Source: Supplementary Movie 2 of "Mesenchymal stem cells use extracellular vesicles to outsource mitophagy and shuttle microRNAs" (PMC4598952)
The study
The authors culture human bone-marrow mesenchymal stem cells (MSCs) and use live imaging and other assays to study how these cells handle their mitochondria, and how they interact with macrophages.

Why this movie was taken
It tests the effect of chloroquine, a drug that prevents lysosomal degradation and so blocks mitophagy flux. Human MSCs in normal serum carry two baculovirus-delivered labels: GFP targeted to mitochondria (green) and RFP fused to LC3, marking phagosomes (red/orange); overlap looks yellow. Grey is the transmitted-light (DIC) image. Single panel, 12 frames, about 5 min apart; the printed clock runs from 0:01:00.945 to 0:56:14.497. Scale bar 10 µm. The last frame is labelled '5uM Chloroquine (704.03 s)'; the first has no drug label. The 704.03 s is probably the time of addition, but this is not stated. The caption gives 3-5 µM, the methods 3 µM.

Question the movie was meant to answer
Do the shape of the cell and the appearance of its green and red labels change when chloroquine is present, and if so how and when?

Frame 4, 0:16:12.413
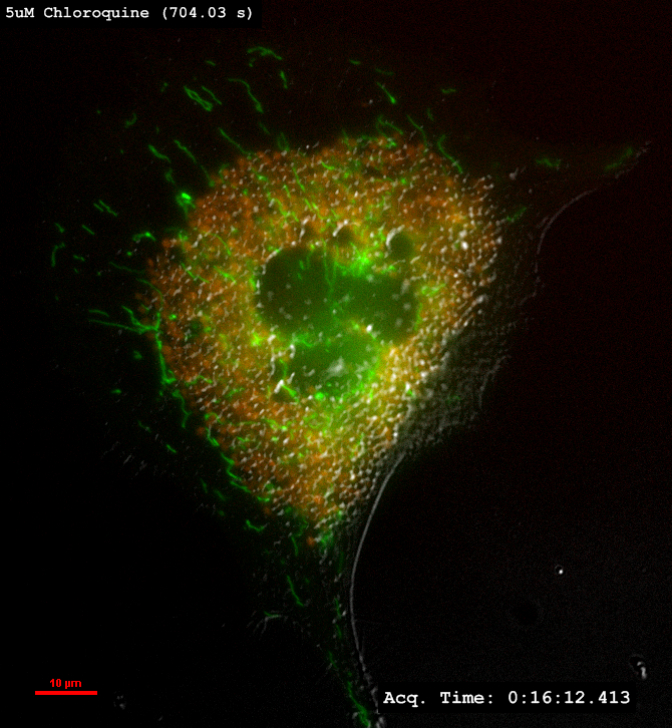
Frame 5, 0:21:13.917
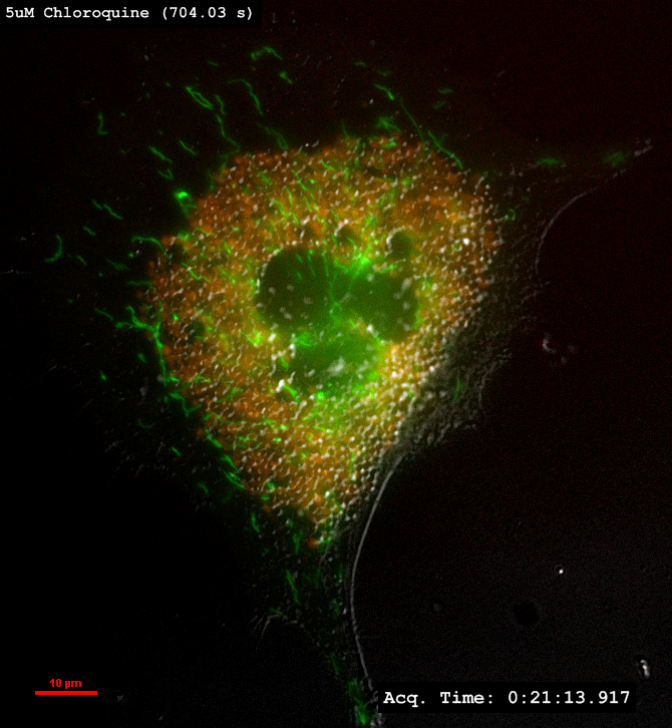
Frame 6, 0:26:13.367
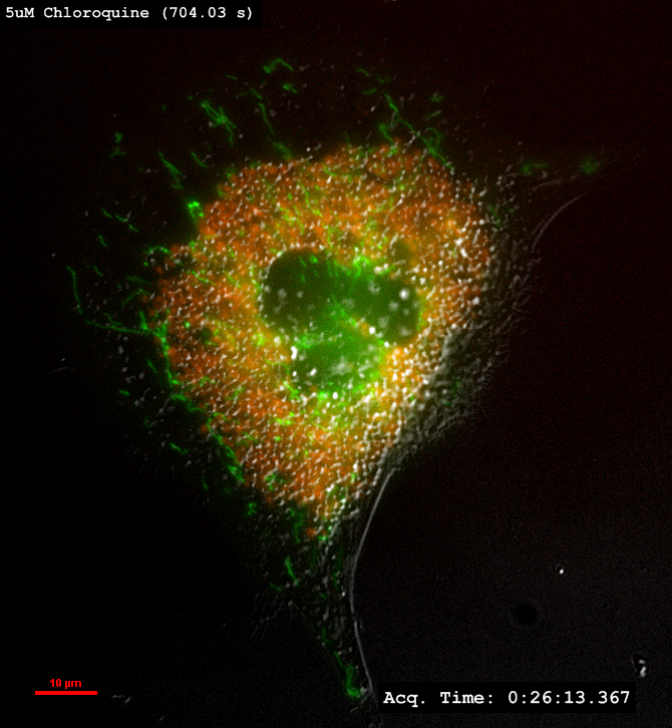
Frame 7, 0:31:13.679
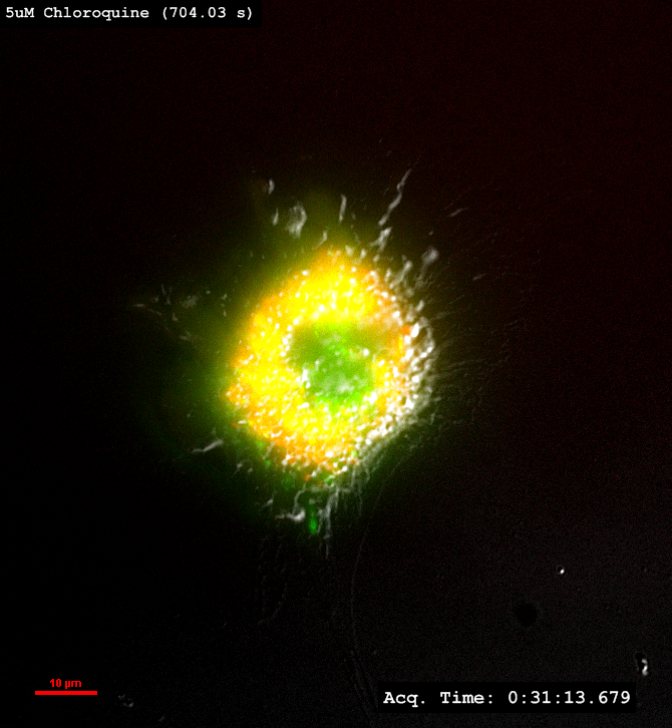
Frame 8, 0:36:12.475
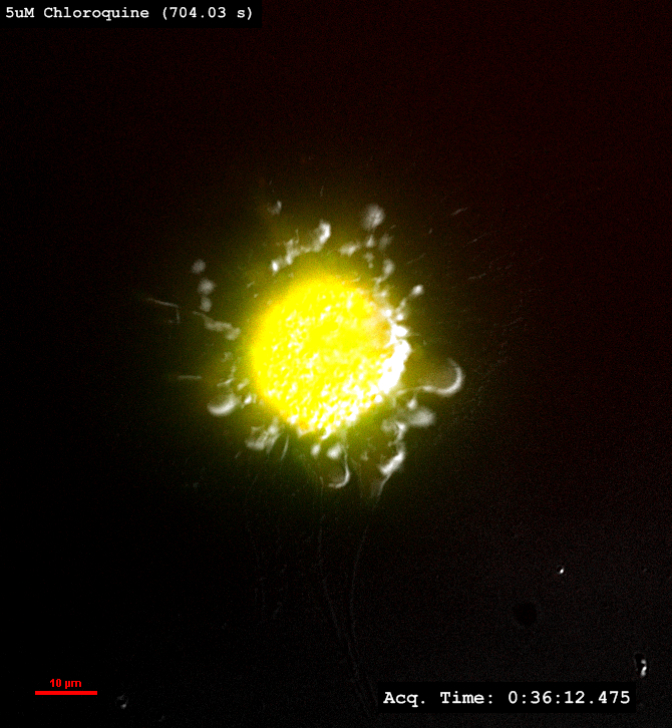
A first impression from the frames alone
Threshold-like collapse: two quiet frames after presumed addition, a small retraction, then complete rounding within one interval. Seen: shape holds at frames 4 and 5, the margin draws in by 1-3 µm at frame 6, and the cell is round by frame 7 with its arm and process gone. All regions fail together. Inference: this looks like a switch (global contractility with adhesion failure, for example a calcium or Rho surge) and not a gradual lysosomal backlog. It is fast for mitophagy block at a few micromolar chloroquine, so lysosome permeabilisation, light damage to RFP- or GFP-loaded organelles, or handling stress at addition compete.

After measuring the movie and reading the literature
Chloroquine-treated stem cell wavers, then suddenly balls up
In the one cell filmed with chloroquine, the edge drew in by about 2 micrometres some 10-15 minutes after the labelled addition and within the next five minutes the cell collapsed into a blebbing ball; this is the death the authors filmed, and with no untreated control the movie cannot say whether drug, light or handling triggered it.

The tests that would decide this finding are absent: no vehicle-treated, unilluminated or unlabelled cell was filmed with this protocol, no calcium, Rho, caspase or lysosome reporter was used, and there is one chloroquine cell (1 of 1). What follows describes that cell.

It is a spread human mesenchymal stem cell with green mitochondria and red LC3 compartments. The drug label first appears on frame 4, and the field jumps about 7 pixels between frames 3 and 4, which fits addition at 11:44. With the jump corrected, the left and upper margin is stationary through frame 5, retracts by a median of about 2 µm at frame 6, and by at least 12 µm at frame 7. Retraction fibres mark the old footprint. Static debris neither moves nor blurs, so drift and focus are excluded.

The reading needs two corrections. First, refractile granules in the thin margin multiply before rounding, from 30-54 in frames 1-4 to 67 at frame 5 and 141 at frame 6. Only frame 6 is secure, because at a stricter threshold frame 5 equals frame 1. Second, withdrawal at frame 6 is uneven, about 3 µm at the top and under 1 µm at the lower left. Mitochondria toward the tail seem to draw in a frame earlier. A stricter margin threshold shows only 0.5 µm at frame 6, and the arm tip measure is inconclusive. Whether all regions then failed together is unresolved at five-minute sampling.

A switch is therefore not shown. Spread cells round up quickly for mechanical reasons alone, with blebs and retraction fibres, even under trypsin (PMC4807848). Blebbing and later disintegration suggest death, probably apoptosis, but this is inference.

The trigger is also not shown. The longest peripheral mitochondria shortened, and red background rose, from before addition. In Movie 1, captioned as normal culture, the margin withdraws over fibres in the last of fifteen distinct images, then the movie stops; the image before it is confounded by a field shift. None of four other movies shows full collapse, but none contains chloroquine. Labelling lowers tolerance to light in another cell line (PMC4611486). My favoured trigger, chloroquine acting on a cell already burdened by labels and light, is a judgement at about 40%.

The paper reports the event as apoptosis from blocked mitophagy flux, citing this movie alone. Fig. 2 and the supplementary text add no chloroquine data. The new part is only timing and a precursor in one cell.

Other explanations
1. Blocked mitophagy causing apoptosis (authors): for, the order in time and their statement that bafilomycin also kills; against, under 20 min, no vehicle control, no flux readout. About 15%.
2. Fast lysosome damage or calcium/Rho surge from chloroquine: for, speed, granules and the frame 6 red rise; against, no reporter and granules not identified. About 15%.
3. Chloroquine plus light: for, crowded labelled organelles, repeated two-colour imaging, speed; against, light dose unknown and synergy untested. About 40%.
4. Light, labelling or prior sickness alone: for, mitochondrial shortening and red background rise began before addition, and Movie 1 withdraws without drug in its last image; against, the outline held until after addition and Movie 1 does not round up in what is shown. About 20%.
5. Addition stress: for, the field jump between frames 3 and 4; against, two further frames hold the outline. About 10%.
6. Focus, drift or splice artefact: rejected; static debris moves 0.5 px or less per interval over frames 5-7 and stays sharp, and fibres lie on the old footprint. Under 2%.
7. Mitotic rounding: multi-lobed nuclear region persists at frame 6, then blebbing and disintegration. Under 3%.

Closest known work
Nearest: PMC4598952 (source, opened by passages): the same movie, called apoptosis. What is left as new is only descriptive timing in one cell: about 10-15 min to first retraction, 15-20 min to rounding, with an uneven precursor.
PMC4807848 (opened): rounding from a spread state is quick (from about 30 s) and stores membrane in bleb-like protrusions, with retraction fibres; same shape sequence, but by trypsin in other cells.
PMC4611486 (opened): transfection and labelling each lower by 20-25% the light intensity that kills U2OS cells; same confound, different light regime, scored at 20-24 h.
PMC8718804 (opened): model of photodamage with an irreversible inflection point, PC3 cells; no chloroquine.
PMC6557974 (opened): review citing the source on mitophagy and MSC survival; no timing.
PMC3899331 (opened): Vpr, long mitotic rounding before death; not a match.
Abstracts only: PMC11139034 (caspase-cleaved ROCK1 drives apoptotic contraction and blebbing); PMC7972315 (GPN raises cytosolic pH fast, calcium more slowly; bafilomycin raises lysosomal pH over hours); PMC7352983 and PMC5612465 (chloroquine and lysosomal permeabilisation in cancer cells).

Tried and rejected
Drift: the field jump between frames 3 and 4 was removed before measuring. Focus: static debris sharpness steady over frames 4-6. Red-threshold body area as footprint: rejected, contaminated by rising red background. Ridge tracking of arm and tail edges: unstable, not used. Red/green ratio rise 0.89 to 1.16 as a drug effect: begins before addition and shares the background rise, though the frame 6 step exceeds background and is reported as unexplained. Intensity after frame 7: clipped. Movie 1 as a clean negative control: rejected; it is a crop with each image held 8 times and no clock, and its margin withdraws at the end. My first reading of Movie 1 counted its last two images; the measured 40 px field shift into image 14 means only image 15 is safe, and I lowered the light-alone rival. Searches, judged by titles and openings, showed no minute-scale rounding of MSCs by micromolar chloroquine; keyword search cannot prove absence.

